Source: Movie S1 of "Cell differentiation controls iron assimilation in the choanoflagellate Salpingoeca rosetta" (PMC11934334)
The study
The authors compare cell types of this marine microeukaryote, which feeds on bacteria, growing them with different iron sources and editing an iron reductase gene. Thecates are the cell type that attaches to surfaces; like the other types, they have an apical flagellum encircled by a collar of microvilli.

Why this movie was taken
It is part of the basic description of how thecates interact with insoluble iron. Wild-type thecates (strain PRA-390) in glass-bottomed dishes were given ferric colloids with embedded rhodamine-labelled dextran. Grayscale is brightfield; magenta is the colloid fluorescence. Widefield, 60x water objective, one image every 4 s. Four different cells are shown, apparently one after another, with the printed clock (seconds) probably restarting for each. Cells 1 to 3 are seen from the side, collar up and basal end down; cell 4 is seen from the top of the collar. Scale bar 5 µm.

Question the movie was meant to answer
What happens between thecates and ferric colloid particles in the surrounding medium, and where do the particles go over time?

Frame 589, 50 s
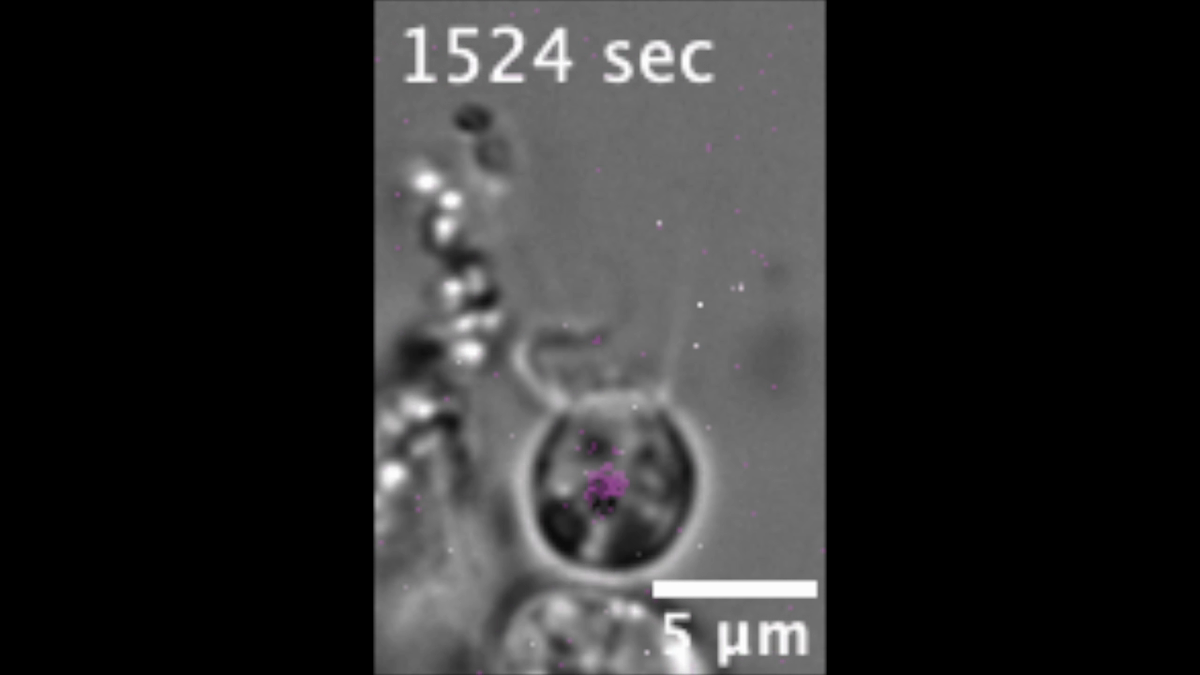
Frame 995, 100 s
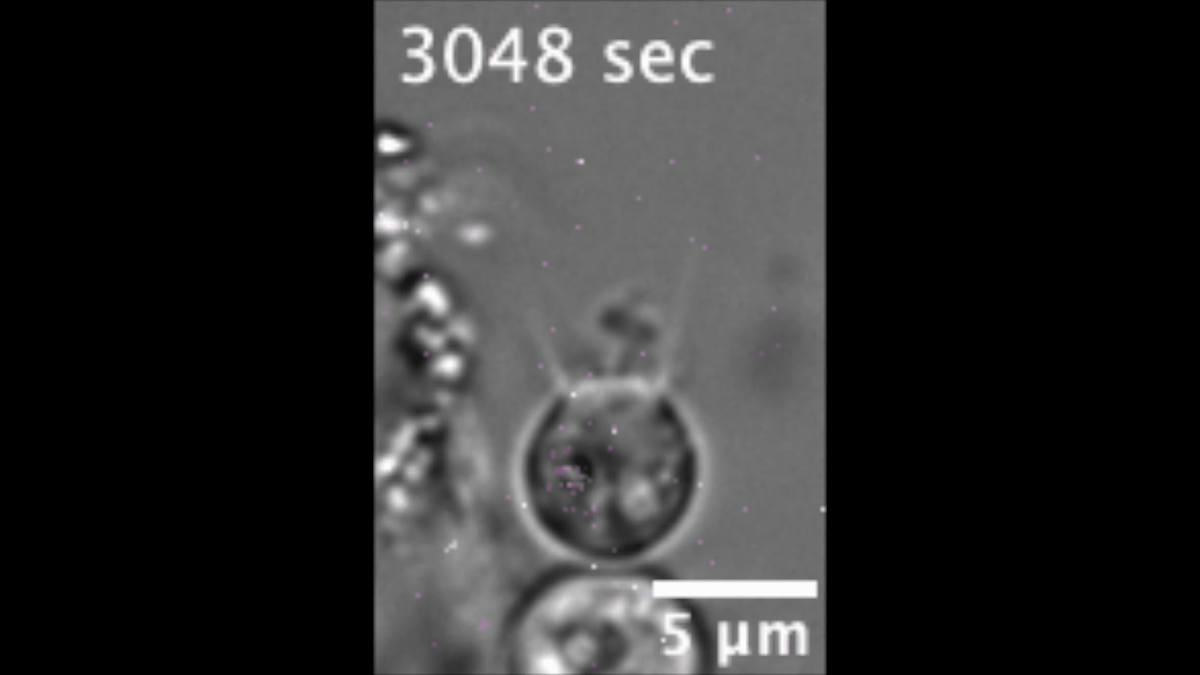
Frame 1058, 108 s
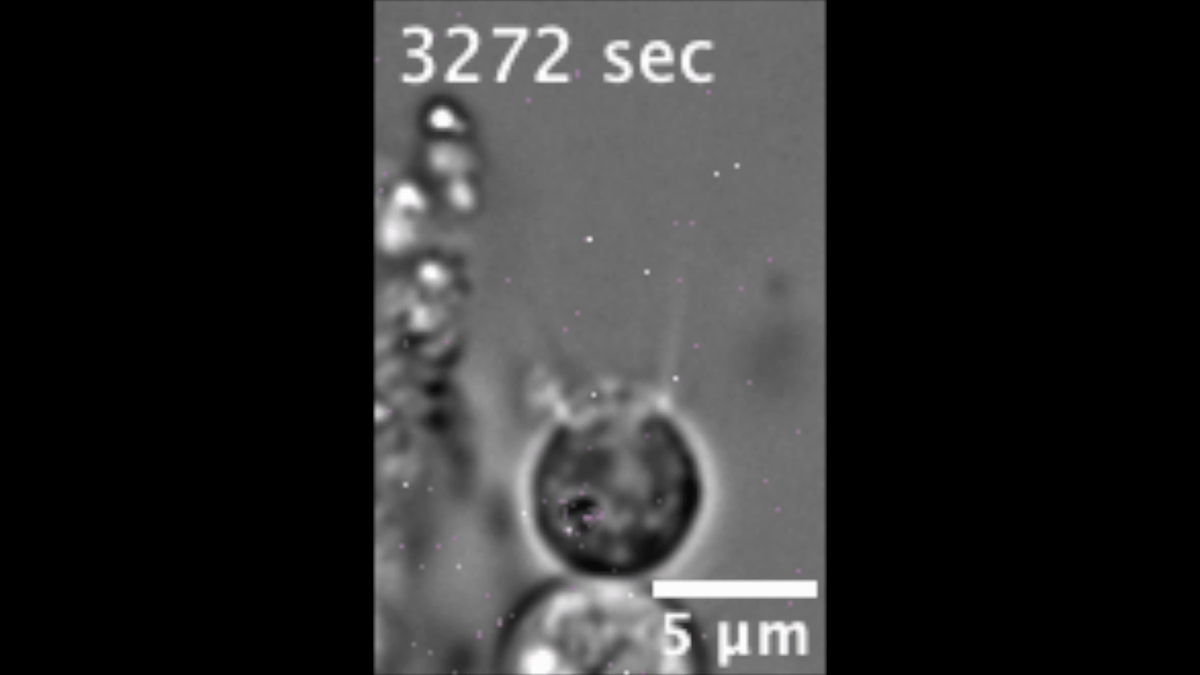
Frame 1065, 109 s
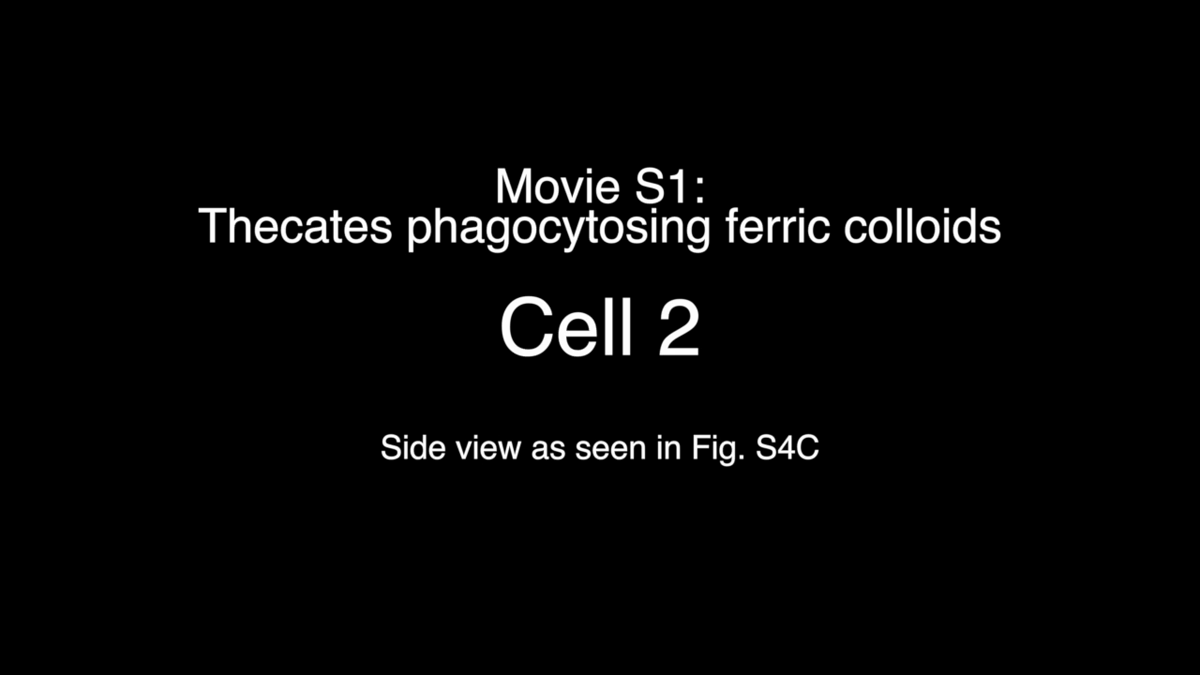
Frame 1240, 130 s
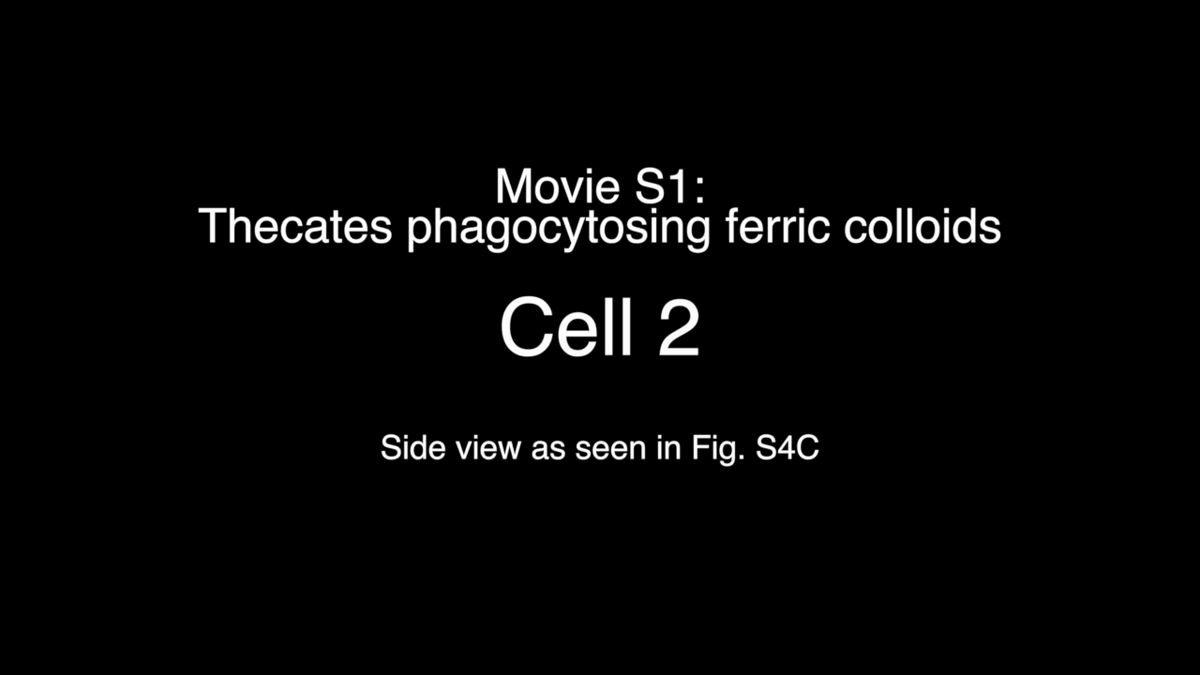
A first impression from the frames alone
Long wait on the collar, then entry within about a minute. Seen: colloid stays on the collar about 11 min (cell 1), 14 min (cell 2) and 3 min (cell 4), then passes the cell margin within about 45 s, under a minute and about 12 s. Known: choanoflagellates move prey down the collar and engulf it at the base. Inference: capture and engulfment are separated by a slow, variable step. This could be delivery to a competent site, particle reorientation (cell 2's particle tilts at about 1036 s just before entry), or a triggered commitment to engulf. Only three events, so the distribution of waits is unknown.

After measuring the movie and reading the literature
Particles wait at the collar before being swallowed
In three of three feeding events that could be timed, a choanoflagellate held a rust-like iron particle on its feeding collar for about 3 to 14 minutes and then drew it in within 45 seconds; three bacteria in the same movie waited a similar time, and the source paper's figures and an earlier study already show such waits.

The test this idea needs, live membrane or actin imaging with inert beads in many cells, cannot be run on this movie. What follows concerns timing only.

Thecates catch particles on a collar of microvilli and swallow them near its base. In 3 of 3 scorable events, an iron colloid stayed on the collar for minutes and then crossed quickly: about 680 s then at most 45 s in cell 1, about 815 s then at most 32 s in cell 2, and about 175 s then 8-12 s in cell 4. Cell 3's colloid enters out of focus.

The wait is not particular to iron as far as these numbers go. Three bacteria in cells 1 to 3 stayed about 250, 350 and 400 s before disappearing at the cell margin; their ingestion is inferred. Three against three is too few to exclude a difference, and the two longest waits are colloids.

What happens during the wait is mixed. In cell 1 both a colloid and a bacterium creep inward at about 2 nm/s, and their exposed area shrinks before they vanish. That suggested that seating and engulfment fill the wait. An added measurement went against making this general: cell 3's bacterium does not move for about 190 s, then steps inward, stalls and disappears, and cell 4's colloid sits still, jumps inward at 324 s, sits again and enters. The jump coincides with a large clump leaving. These plateaus are friendlier to the first reader's discrete step, or to reorientation, but show neither. Cell 2's tilt occurs when it is already half inside. In cell 2 alone, a bacterium lies ahead of the colloid for about 260 s.

The source paper prints these times. Figure 2D gives 0, 668 and 704 s for cell 1, and Figure S4C gives 0, 832 and 1068 s for cell 2 and 0, 120 and 128 s for cell 4. For cell 4 its zero is about 56 s after attachment in the movie. The passages read do not discuss the delay. The nearest other paper, Dayel and King (2014), describes the same steps for bacteria, with one waiting about 2 min at the collar base and engulfment averaging 20 s.

Conclusion: the observation is real and already plotted; a variable delay before rapid uptake is a known kind of behaviour. The cause of the delay is untested. The remainder is small: longer waits than the earlier example, and one colloid behind a bacterium.

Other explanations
1. Triggered commitment step (about 25%; raised after). For: still plateaus followed by steps in cell 4's colloid and cell 3's bacterium; final crossing 8-45 s. Against: in cell 1 both particles creep and exposed area falls for 1-2 min first. No signalling or actin readout, so untested.
2. Reorientation permits entry (about 15%). For: cell 4's particle jumps inward at 324 s, about 55 s before entry, consistent with folding or turning; cell 2's tilts at 1036 s. Against: cell 2's tilt is during entry; cell 4's jump coincides with loss of the big clump; no clear tilt in cell 1.
3. Continuous slow delivery sets the wait (about 15%). For: cell 1, 2 of 2 particles (-1.8, -2.2 nm/s). Against: cell 3 bacterium and cell 4 colloid do not creep steadily. Starting distance alone also fits poorly in cell 1: similar starts, waits of about 250 and 680 s.
4. Colloid-specific delay (about 10%). Against: colloids 175, 680, 815 s; bacteria about 250, 350, 400 s, overlapping. For: the two longest are colloids, but one was behind a bacterium. 3 vs 3 cannot exclude a difference.
5. Focus, drift or splicing artefact (under 5%). Clocks advance steadily, drift was corrected in cells 1-3, and label or dark material is seen inside afterwards in cells 1 and 2.
Rivals are not mutually exclusive.

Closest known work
PMC4012994, Dayel & King 2014, opened, nearest. Same: S. rosetta thecates; contact, movement to the base (mean 12.5 s, n=8), phagocytic vesicle formation, internalisation; one figured bacterium waits about 2 min at the base; engulfing extension averages 20 s (n=8). Differs: bacteria only; no waits as long as here in the passages read. Left as new: only that waits in this movie reach 3-14 min for 3 colloids and 4-7 min for 3 bacteria, one colloid lying behind a bacterium.
PMC11934334, source paper, opened: prints the colloid times.
PMC6787020, Diaphanoeca grandis, opened for matching passages: ingestion rates, no per-particle wait found.
PMC2991294 and PMC13061334, phagocytic cup models: search result only, not opened.

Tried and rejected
Rejected after the added test: that the wait is generally slow continuous creep; it holds for cell 1 but not for cell 3's bacterium or cell 4's colloid. Magenta-threshold tracking in cell 1 failed on display saturation, replaced by bright-area tracking. First cell 2 tracker locked on the cell body; a mask helped but its early part stays noisy. One run ran out of memory. Cell 1's later bacteria (after about 2270 s) may be several in succession and were not counted. Cell 3's colloid is out of focus. Cell 3's earlier bright body (64-136 s) has no visible arrival and was not counted.

